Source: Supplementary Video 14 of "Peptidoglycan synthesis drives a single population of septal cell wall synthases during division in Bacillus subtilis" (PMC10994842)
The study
The authors use live-cell single-molecule imaging in the rod-shaped bacterium Bacillus subtilis to study how the cell wall synthesis machinery moves during division, and how its motion relates to that of the cytoskeletal protein FtsZ. They follow PBP2B, a transpeptidase needed to build the septal wall.

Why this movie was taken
It is the unperturbed example (strain SH147, no drug, normal native FtsZ) for comparison with cells whose FtsZ dynamics are disturbed. Several cells lie flat on agarose in rich medium at 30 °C, viewed by TIRF. Green is a single still image of GFP-FtsZ, a marker of division septa, so it carries no time information. Magenta is the time lapse of HaloTag-PBP2B, labelled sparsely with JFX554 dye so that single molecules can be seen. Tracks found by TrackMate that pass length, displacement and speed filters are drawn in cyan. The yellow arrow is not explained in the caption. One frame per second (500 ms exposure); the clock appears to be min:s, 00:00 to 02:28. Scale bar 1 µm.

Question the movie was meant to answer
How, if at all, do individual PBP2B molecules move relative to the axis of the division septum?

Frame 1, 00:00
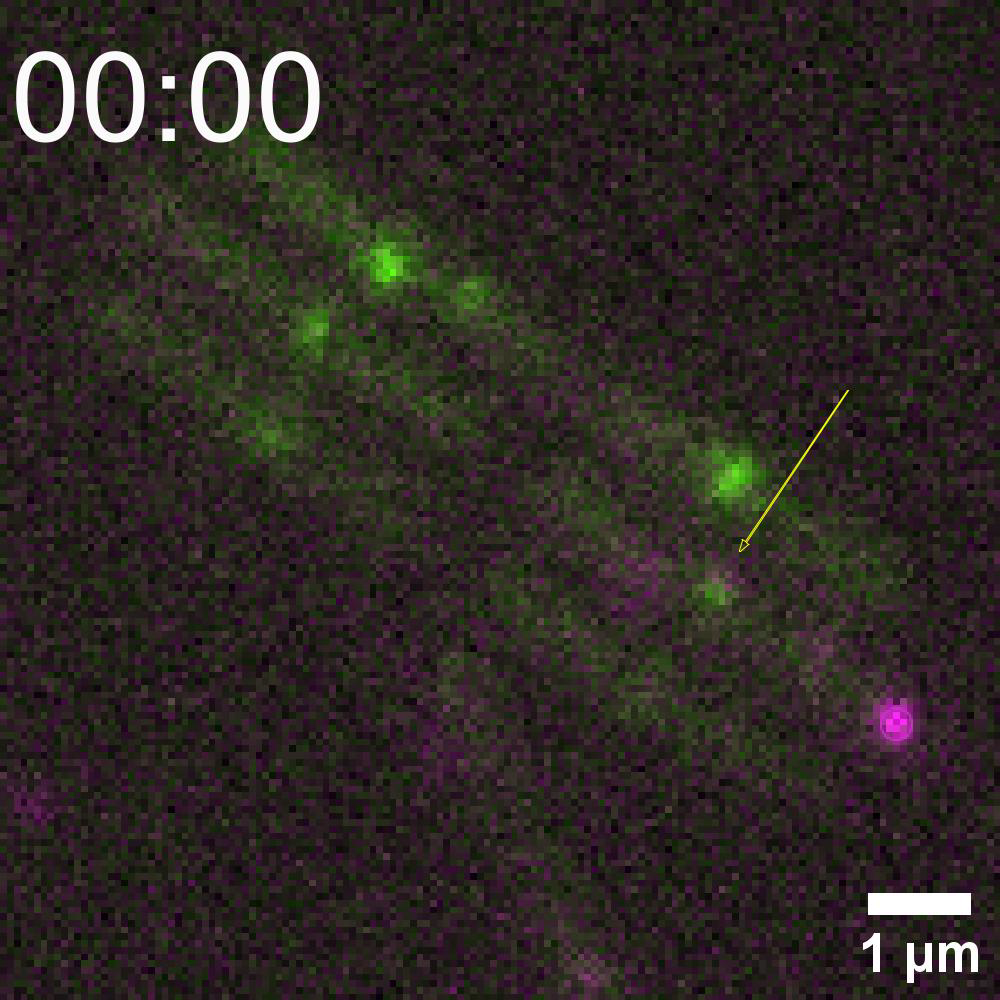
These *B. subtilis* rods divide by building a cross-wall at midcell. FtsZ, a tubulin relative, polymerises under the membrane into treadmilling filaments that condense into a ring and recruit the division machinery. Within that machinery, PBP2B crosslinks new peptidoglycan and works with the glycosyltransferase FtsW, which polymerises the glycan strands. The experiment asks whether single PBP2B molecules sit still, diffuse, or travel around the division ring, across the cell's long axis. Directed motion could be powered by wall synthesis, by FtsZ treadmilling, or by both, and this unperturbed strain provides the reference.

At the start, several roughly parallel cells carry compact GFP-FtsZ foci, with fainter FtsZ signal along their bodies. These foci mark division sites, seen as short patches because TIRF lights only the part of each ring nearest the coverslip. Their differing brightness may reflect different stages of assembly or different contact with the glass.

The brightest HaloTag-PBP2B spot lies about 2 µm along the rod axis from the arrowed FtsZ site, so it is not at that septum. It could be a PBP2B cluster at a pole or older septum, or a fluorescent particle. A weak PBP2B signal overlaps the edge of the arrowed FtsZ focus, too dim to call a bound molecule from one frame. The faint haze elsewhere probably includes molecules diffusing in the membrane, blurred by the 500 ms exposure. No track is drawn yet.

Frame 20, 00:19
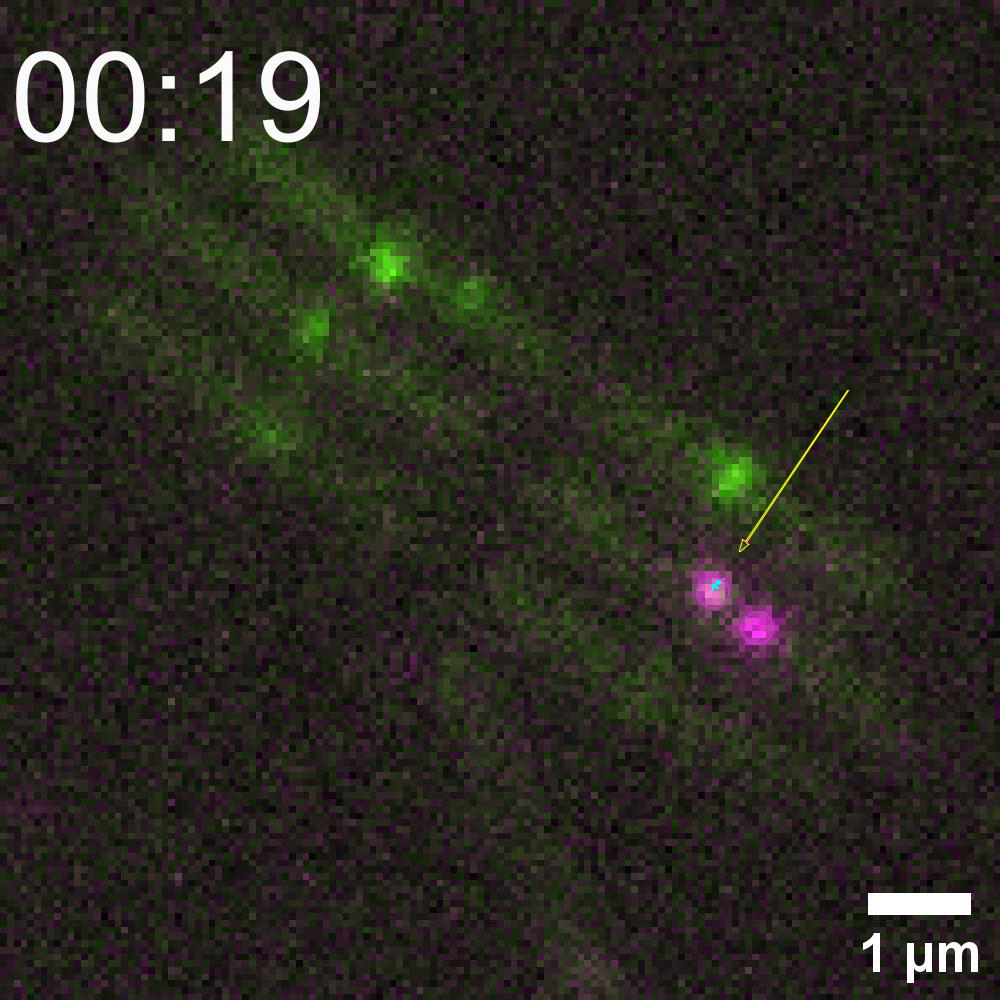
A PBP2B molecule at the arrowed division site is creeping around it and coming into clearer view. Weak PBP2B signal has sat at one edge of the FtsZ focus since the start, hardly moving; from about 00:09 to 00:18 it brightens gradually, roughly threefold, as it moves about 0.12 µm across the rod, along the septal axis. So gradual a rise suits a molecule already in the ring being carried toward the glass, into the TIRF field, better than sudden capture from the membrane, although dye behaviour or a second molecule could contribute. A weak fixed spot beyond the cells keeps its brightness, which argues against refocusing.

The pace, about 12 nm/s, would suit a synthase pulled along as it builds glycan, but FtsZ treadmilling could also carry it. The shift is larger than the scatter of a few hundredths of a micrometre, yet nine seconds is a short run.

The other PBP2B spots mostly lie away from FtsZ foci and last a few seconds, which suggests untethered molecules or loose fluorescent particles. The bright spot from 00:00 had left its place by 00:02, so a stable polar or old-septum cluster is unlikely. The bright neighbour at 00:19, about 0.6 µm along the cell, has no track.

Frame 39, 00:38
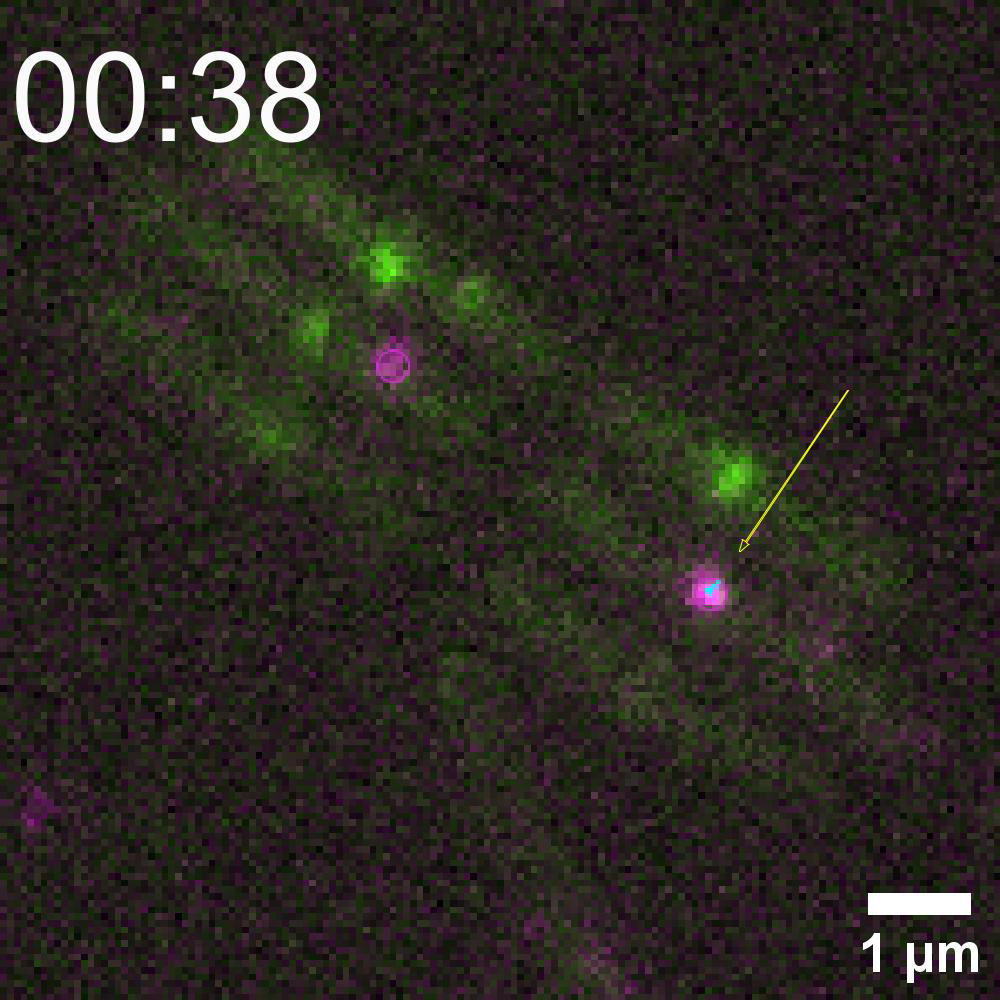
The PBP2B molecule at the arrowed division site stays bound to the machinery and barely advances. It keeps its brightness, and its track has lengthened to roughly 0.15-0.2 µm, still mostly across the rod. Only about 0.04 µm was added in these 19 s, or some 2 nm/s, against about 12 nm/s just before, so it has slowed sharply instead of holding one speed. Because it is now beneath the middle of the FtsZ focus, where the ring should run nearly parallel to the glass, the slowing is unlikely to be a foreshortened view of faster travel. The molecule may be synthesising very slowly, or pausing between strands or for lack of precursor. One short advance followed by a near-stop does not yet prove directed motion. In *B. subtilis*, FtsZ filaments in mature rings treadmill at a median of 27 nm/s (PMC8079713), so steady carriage by them looks less likely, though FtsZ dynamics are not recorded here.

The neighbouring PBP2B spot behaves differently: it shifts about 0.25 µm, largely along the cell, and is lost between 00:26 and 00:28. Other spots come and go away from FtsZ foci without tracks, consistent with unbound molecules diffusing, unbinding or bleaching.

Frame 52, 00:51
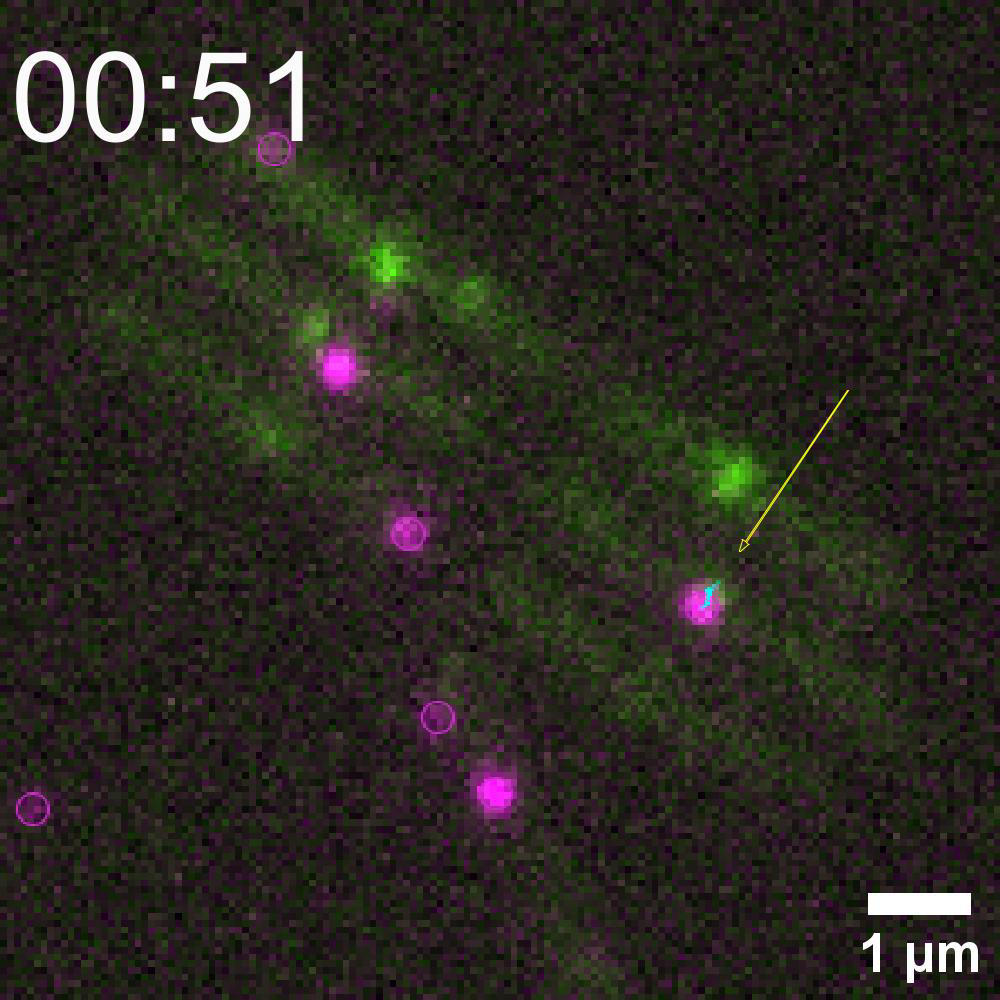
The PBP2B molecule at the arrowed septum has resumed its travel around the division ring, in the same direction as before its pause. It moves about 0.15 µm in these 13 s, near 12 nm/s, with most of the advance between about 00:40 and 00:47. Its track now spans roughly 0.3 µm, perpendicular to the cell's long axis. Continuing on one heading for some 40 s makes localisation jitter or free diffusion unlikely, so the earlier doubt about directed motion has weakened. In *E. coli*, active FtsW-FtsI complexes move at around 8 nm/s, so this molecule is probably processively building septal wall, with the slow stretch a pause. FtsZ-driven motion cannot be excluded from this movie alone.

Elsewhere, PBP2B spots vanish and reappear some 0.5 µm away within seconds and earn no tracks. They are probably molecules diffusing in the membrane, though separate molecules blinking on could look the same.

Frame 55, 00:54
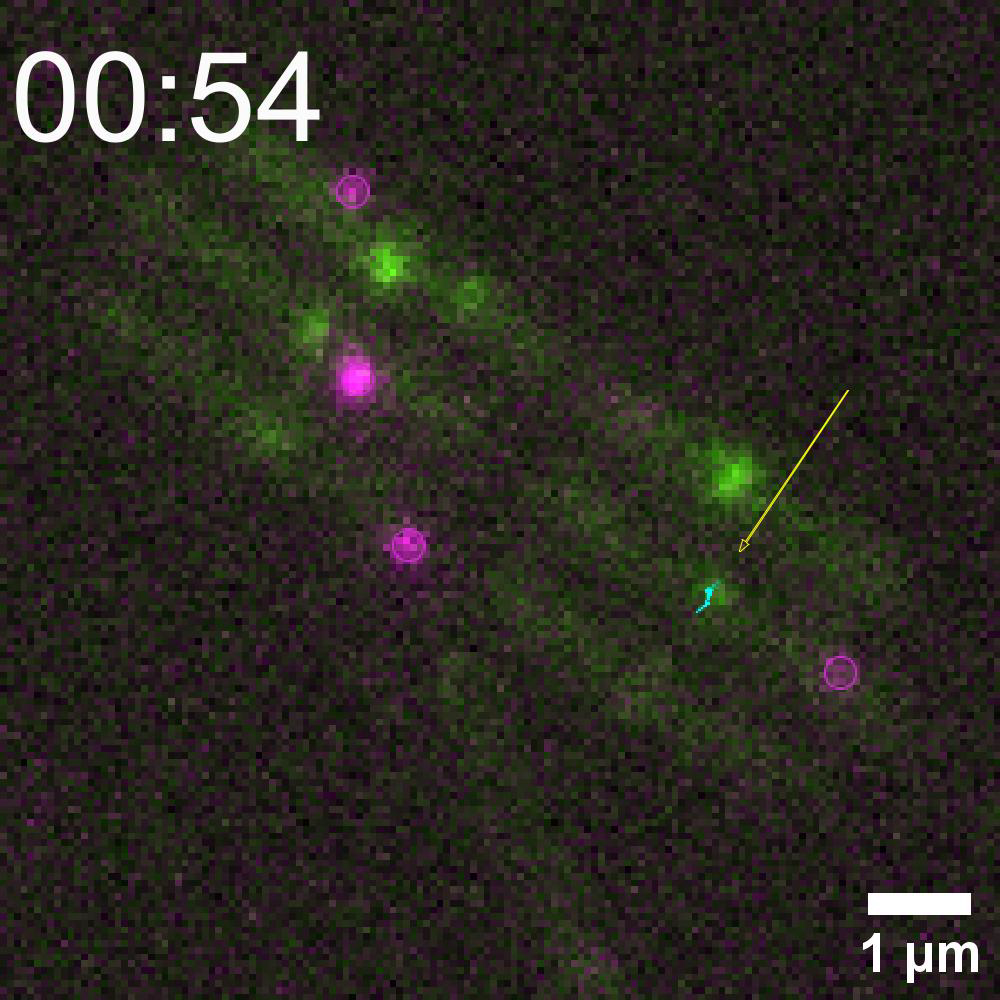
The PBP2B molecule at the arrowed septum has ended its visible run. It is bright at 00:52, barely detectable at 00:53 and gone at 00:54, leaving a track of about 0.35 µm, aligned mainly across the cell at the faint FtsZ focus. Such an abrupt loss suits a single dye bleaching, or the molecule leaving the synthesis complex. Travelling out of the TIRF-lit part of the ring is less likely, because at this pace it should dim over many seconds, and it held full brightness until the end. Since bleaching cannot be told from unbinding, the 43 s of clear visibility is only a minimum for how long PBP2B stayed bound; if the weak signal at the focus from the start was the same molecule, the minimum is about 53 s. The tracked run, pause included, averages about 7-8 nm/s, a speed compatible with slow septal wall synthesis.

In the neighbouring group of cells, a bright PBP2B spot about 0.5 µm from an FtsZ focus persists but shifts 0.1-0.2 µm back and forth without a steady heading, as expected for a loosely confined molecule not engaged in directed synthesis.

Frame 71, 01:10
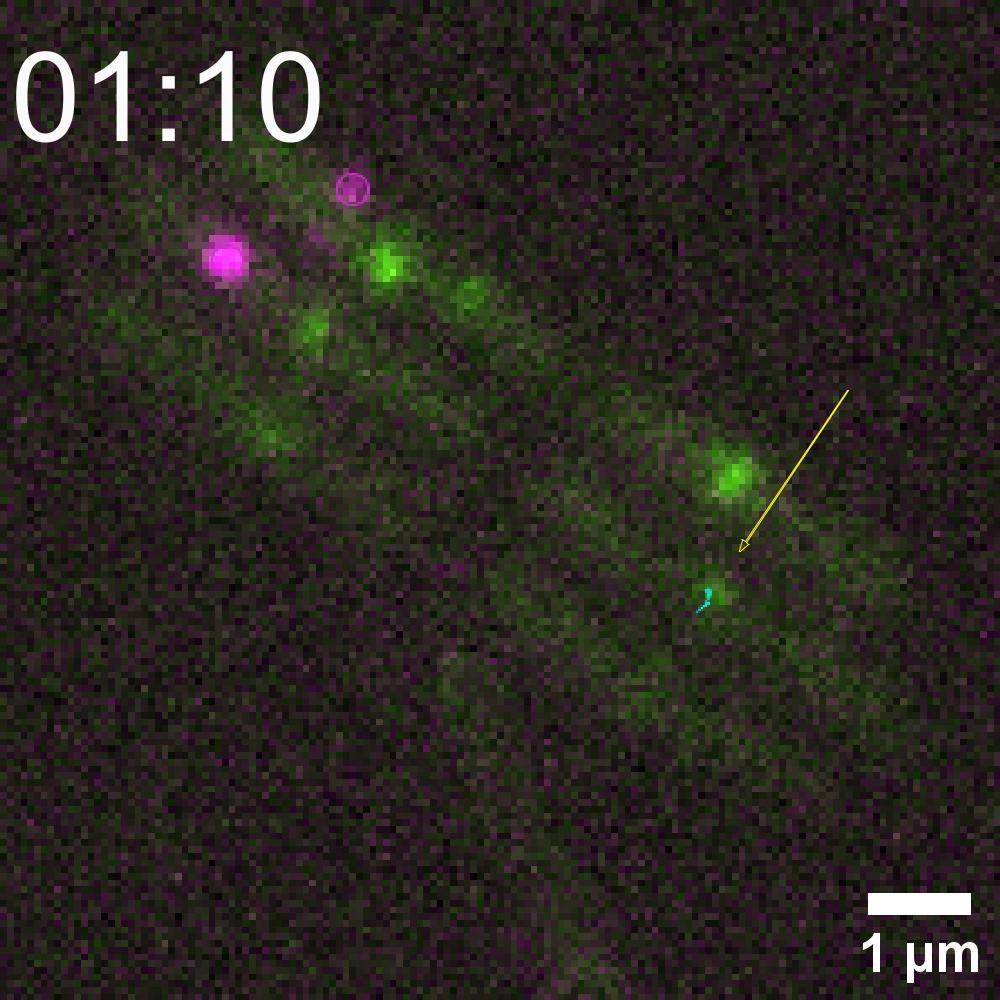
The arrowed septum gains no newly visible PBP2B molecule in the 16 s after the tracked one disappeared. Because labelling is sparse, unlabelled PBP2B may still be working there. The drawn track is shortening only because its oldest part is being dropped, so the molecule has not moved backward.

Away from the FtsZ foci, PBP2B behaves very differently. About 1.1 µm from the nearest focus, a bright spot that appears by 01:05 shifts roughly 0.3 µm across the cell in 2 s and is back by 01:08-01:10. That is more than ten times the septal molecule's average speed and keeps no heading, which suggests membrane diffusion rather than synthesis. Crossing the cell is therefore not enough to show directed motion. Other spots fade or reappear within seconds.

One dim spot at the edge of the uppermost cell stays within a few hundredths of a micrometre, perhaps an immobilised PBP2B or dye stuck to the glass. Its stability argues against much drift now. A weak fixed spot beyond the cells, visible through the earlier run, likewise moved no more than about 0.03-0.04 µm, so drift cannot account for the septal molecule's 0.35 µm.

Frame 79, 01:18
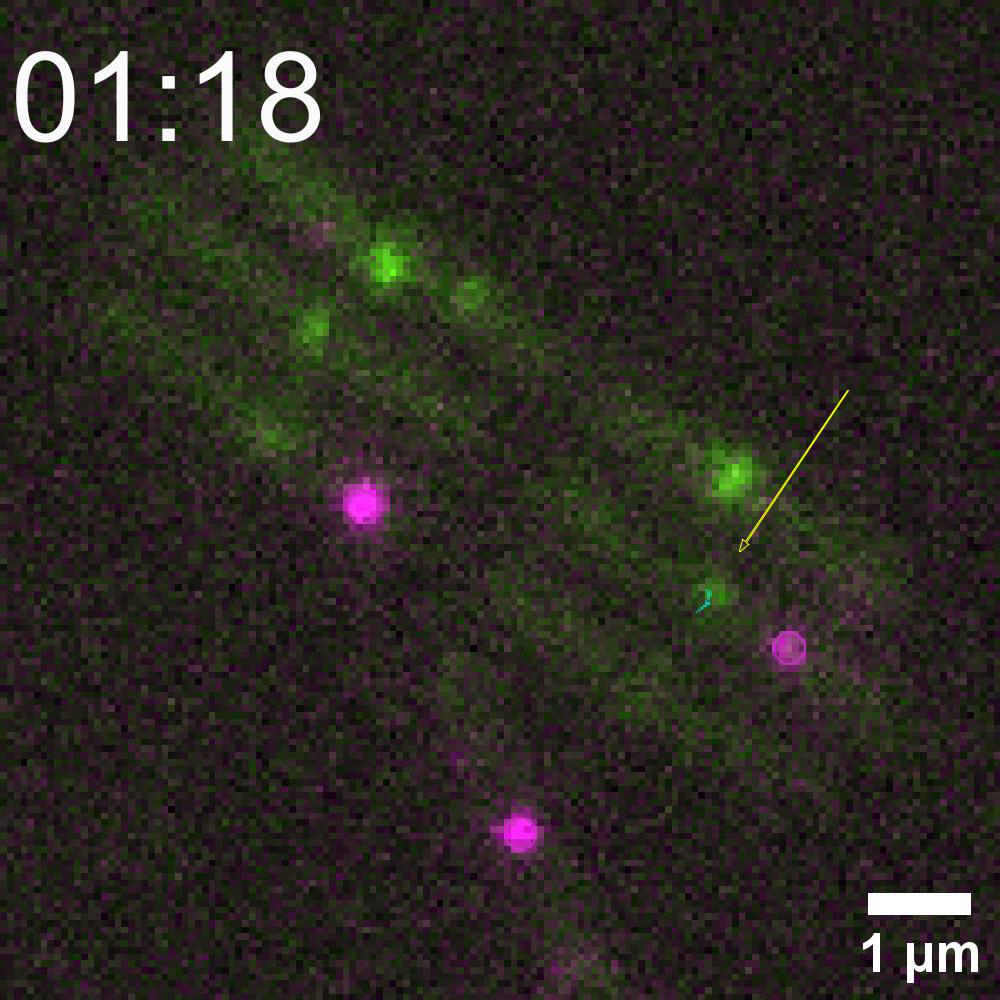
Away from the division sites, PBP2B keeps turning over and wandering, while the arrowed septum still shows no new labelled molecule. The bright PBP2B spot far from any FtsZ focus dims at 01:11-01:13, recovers by 01:14 within about 0.2 µm of its earlier place, then is gone by 01:17. If it is one molecule, it was probably blinking or moving fast enough to blur before bleaching or leaving.

About 1 µm along the rod from the arrowed FtsZ focus, PBP2B spots arise by 01:14-01:15. Between 01:17 and 01:18 the apparent step there is about 0.35 µm, mostly across the cell, after an earlier shift mainly along it. If these are the same molecule, it moves some forty times faster than the septal run averaged and holds no heading, which fits membrane diffusion. Two other bright spots, one about 1 µm from the nearest focus and one in the lowest cell, earn no tracks either.

The immobile spot on the uppermost cell holds to 01:15, then vanishes by 01:17, consistent with single-dye bleaching or release.

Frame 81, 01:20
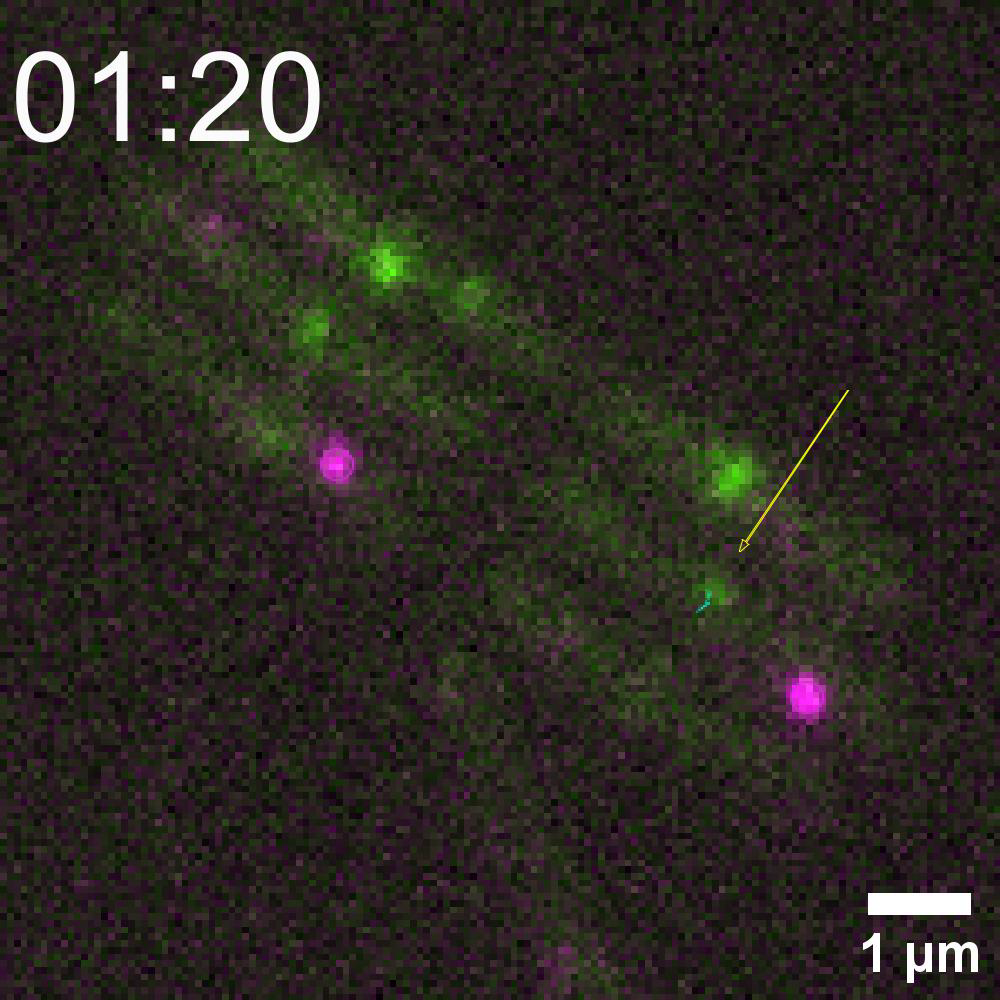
PBP2B away from the division sites keeps exploring the cell surface on a scale of seconds, while the arrowed septum still gains no newly visible molecule. Beyond the arrowed FtsZ focus, a PBP2B spot brightens and shifts about 0.3 µm, then another 0.2 µm, obliquely to the rod axis and away from the focus. At 01:19 its image is stretched roughly along this path, as expected if one molecule moves during the exposure. Two steps the same way can arise by chance in a random walk, and at about 0.25 µm/s it travels some thirty times faster than the septal run averaged, so membrane diffusion remains the likelier reading.

In the leftmost cell, the bright PBP2B spot dims into two weak detections at 01:19, then reappears about 0.45 µm away, mainly along the rod. This may be one blurred, mobile molecule or two different molecules. The lowest cell's spot shifts about 0.3 µm while dimming and is gone by 01:20, through bleaching, fast movement or release.

